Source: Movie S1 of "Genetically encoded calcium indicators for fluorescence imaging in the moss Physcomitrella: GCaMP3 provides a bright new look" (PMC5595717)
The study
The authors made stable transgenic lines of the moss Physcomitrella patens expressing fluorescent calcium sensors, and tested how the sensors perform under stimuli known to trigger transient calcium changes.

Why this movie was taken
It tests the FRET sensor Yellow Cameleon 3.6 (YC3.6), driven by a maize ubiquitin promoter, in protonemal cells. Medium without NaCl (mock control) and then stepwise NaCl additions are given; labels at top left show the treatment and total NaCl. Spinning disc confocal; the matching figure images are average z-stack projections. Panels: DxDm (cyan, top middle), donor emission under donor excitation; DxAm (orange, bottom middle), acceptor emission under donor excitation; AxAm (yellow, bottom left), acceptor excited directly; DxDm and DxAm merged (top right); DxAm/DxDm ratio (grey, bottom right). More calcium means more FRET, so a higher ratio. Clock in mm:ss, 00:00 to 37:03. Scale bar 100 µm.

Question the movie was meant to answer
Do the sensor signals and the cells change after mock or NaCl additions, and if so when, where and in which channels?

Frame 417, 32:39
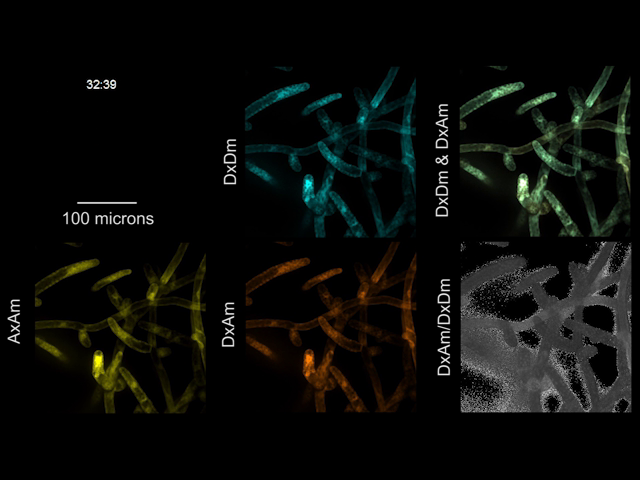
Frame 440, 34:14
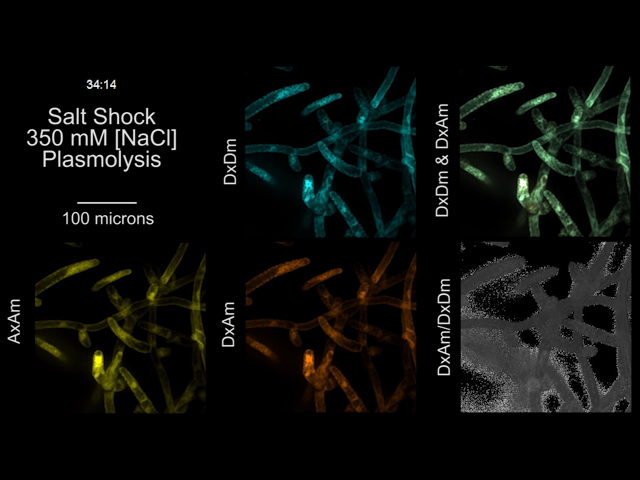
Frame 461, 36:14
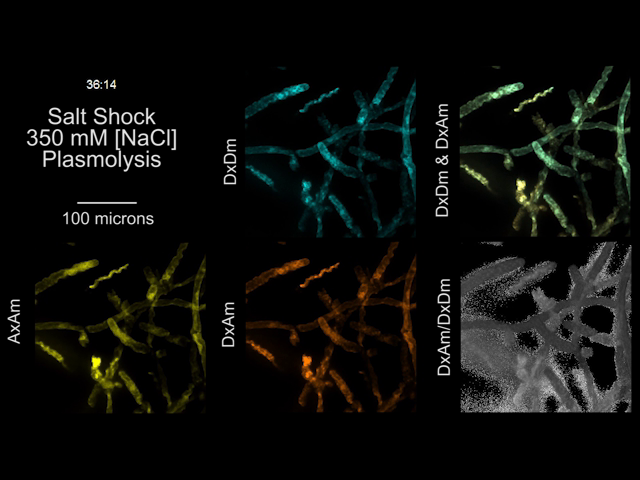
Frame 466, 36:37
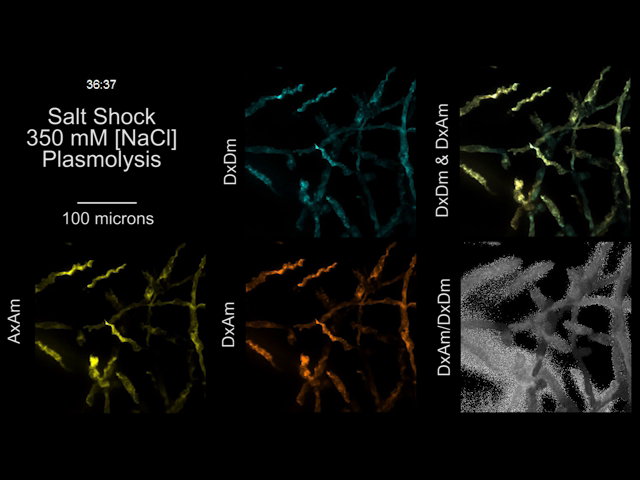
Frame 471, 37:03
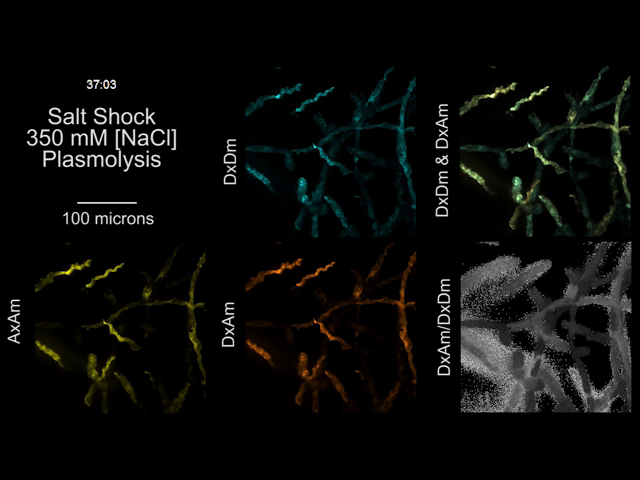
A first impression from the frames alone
Acceptor failure splits the plasmolysed cells, and may follow how they collapse rather than how early. Seen: within about 50 s of plasmolysis the cells divide. Some lose about half or more of AxAm while DxDm changes much less. Others keep AxAm and a raised ratio. The short neighbour is among the first to collapse (36:14) yet keeps its acceptor at 37:03. The blunt cell and lower filament collapse at a similar time and lose theirs, so time since collapse alone does not explain the split. Many keepers are continuous thin threads, and many losers are lumpy or broken. Known: YFP-type acceptors are quenched by acid and chloride, and FRET ratios then mislead. Inference: lumpy collapse may tear the vacuole or plasma membrane and acidify or salt-load the cytosol, while thread-like collapse keeps membranes intact. The link with shape is a visual impression from a few overlapping cells.

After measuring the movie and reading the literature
Salt-collapsed moss cells split in sensor failure
Within about 50 seconds of salt-driven collapse in one film, 13 of 19 measured moss cell regions lost much of the yellow half of a calcium sensor relative to the cyan half, while 6 kept it, and neither the timing nor the measured tightness of collapse clearly explains which.

What cannot be tested comes first. This is one field with three distinct images after plasmolysis, no pH, chloride, membrane or viability marker and no washout. Neither other movie reaches plasmolysis in the frames viewed. Cause and death are therefore inference.

Seen: after 350 mM NaCl the cells pull away from their walls and the sensor's two halves part company in most of them. By 37:03 the directly excited acceptor relative to the donor has fallen in 13 of 19 hand-drawn regions (0.04-0.76 of its earlier value) and risen in 6 (1.25-1.59). I moved one region, the lower-right cell, from keepers to the failing group, because at 0.76 it matches the blunt cell at 0.74. Without any regions, the share of cell pixels with very low acceptor rises from 4% to 34%. Quiet intervals before plasmolysis show no such change (0.95-1.04), although single regions swing from 0.61 to 1.71 in the 225 mM transient. In one small bud the acceptor drops 95% in 23 s while the donor hardly moves, so leakage alone does not fit that cell. In several other cells the donor falls too.

The reader's point about time mostly survives. Cells raised early include 10 that fail and 4 that keep; late ones 3 and 2 (p = 1.0). Other cut-offs give p from 0.22 to 1.0, one leaning towards early cells failing. With so few late cells, time may still contribute, and the keepers might fail later.

The reader's point about shape does not survive. Losers are not clearly wider (0.69 against 0.58, p = 0.34), nor different in compactness or area, and the stalk, bulb and right side branch are thin losers. Donor contents appear to respread in some losers, but this is marginal (p = 0.06), occurs in some keepers and is not timed to the loss. Losers also peaked at a lower ratio (p = 0.045), and starting brightness correlates with outcome (p = 0.04). Both count against a simple story.

Best inference, about 55%: compartments leak in the failing cells and acid darkens cpVenus before ECFP. Nearest opened paper is PMC7615778, where dying root-cap cells show calcium rise with acidification.

The source paper's text reports about 40% loss in every channel; Fig. 1b plots a deeper field-mean acceptor loss without comment, and Fig. 1a stops at 36:38. The split between cells is not described there and was not found in my seven searches. The practical caution is that the final fall in ratio should not be read as calcium recovery.

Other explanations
1. Plasma-membrane rupture with outside salt entering and chloride or pH quenching (about 20%). For: weak donor widening. Against: Venus-type acceptors are less chloride-sensitive than EYFP (recalled, not tested); medium pH is not given.
2. Denaturation, oxidation or proteolysis of the acceptor (about 10%). For: selective. Against: 95% lost in one 23 s step in the bud.
3. Time lag only: all cells would fail if filmed longer (about 15%, can coexist). For: the continuous last-interval ordering, keepers easing from 36:37, and 12/16 v 1/3 at the 1.15 cut-off. Against: p = 1.0 at the 1.2 cut-off, and the short neighbour, collapsed by 36:14, keeps its AxAm (x1.03).
4. Expression or depth: dimmer cells fail. For: starting AxAm correlates with the final AxAm/DxDm fold (rho 0.47, p = 0.04). Against: classes not separated (p = 0.12), and the brightest cell, the blunt one, fails. Not excluded.
5. Photobleaching (<2%): AxAm fell ~14% in 37 min, shared light.
6. Focus, motion, overlap or display (<3% for the whole split): registration constant, keepers stay bright, saturation (22-35 px, blunt cell) would hide loss. Single ROIs may be affected.
7. Residual DxDm is autofluorescence after sensor leakage: not excluded in the dimmest cells; in the bud it would need exact compensation, since AxAm/DxDm was normal at 36:14.

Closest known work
Nearest opened: PMC7615778. Arabidopsis root-cap cell death: nuclear YC3.6 calcium transient with acidification onset at the same time in 14/18 cells, then nuclear leakage and later vacuole collapse; the plasma membrane stays protein-tight; nuclear YFP fades in dying smb-3 cells. Same: single cells pass through a calcium rise and conditions that dim YFP. Differs: developmental death, separate pH sensor, no plasmolysis, no moss. Left as new: a per-cell split in acceptor loss within about 50 s of salt plasmolysis in moss, in one field, mechanism untested.
PMC11530775 (opened): review of calcium and acidification in plant cell death, including assumed vacuolar leakage; general mechanism only.
PMC7238208 (opened): Physcomitrella protonemal plasmolysis in 0.8 M mannitol, concave then convex; no FRET sensor, no split in fate in the passages read.
PMC4844282 (opened): plasmolysis forms in Arabidopsis; no sensor failure in the passages read.
PMC8471286 (search opening only): YFP FRET sensors are pH-sensitive and artefact-prone in acidosis; not plant.
PMC4302576 (search opening only): lace plant death under salt, acid and other stress, imaged live; not a FRET study as far as the opening shows.

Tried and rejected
- Shape decides fate: p = 0.34 (width), 0.77 (compactness), 0.71 (area).
- Respreading as a general marker of failure: width p = 0.06; area p = 0.38; compactness p = 0.045 but its rank correlation spans zero under jitter (-0.52 to 0.15); left and upper filaments do not widen (1.00) and 3 of 8 keeper segments widen.
- Pooled two-interval correlation (rho -0.67) dropped: the late interval alone gives -0.27, p = 0.26.
- Higher ratio peak before failure: came out the other way (1.54 v 1.89, p = 0.045).
- Starting brightness: rho 0.47, p = 0.04, against p = 0.12 between classes; unresolved. A repeat of this test in a check stopped on a script error.
- Early versus late onset: no cut-off reaches significance, but only 3-8 cells are late.
- Ratio panel grey values matched the computed ratio loosely (r = 0.45), so the channel panels were used.
- The 35:51 ROI for the short neighbour was off in a check and was corrected; checks reuse the a check values, so its fold over 35:51 there is unreliable, its later values not.

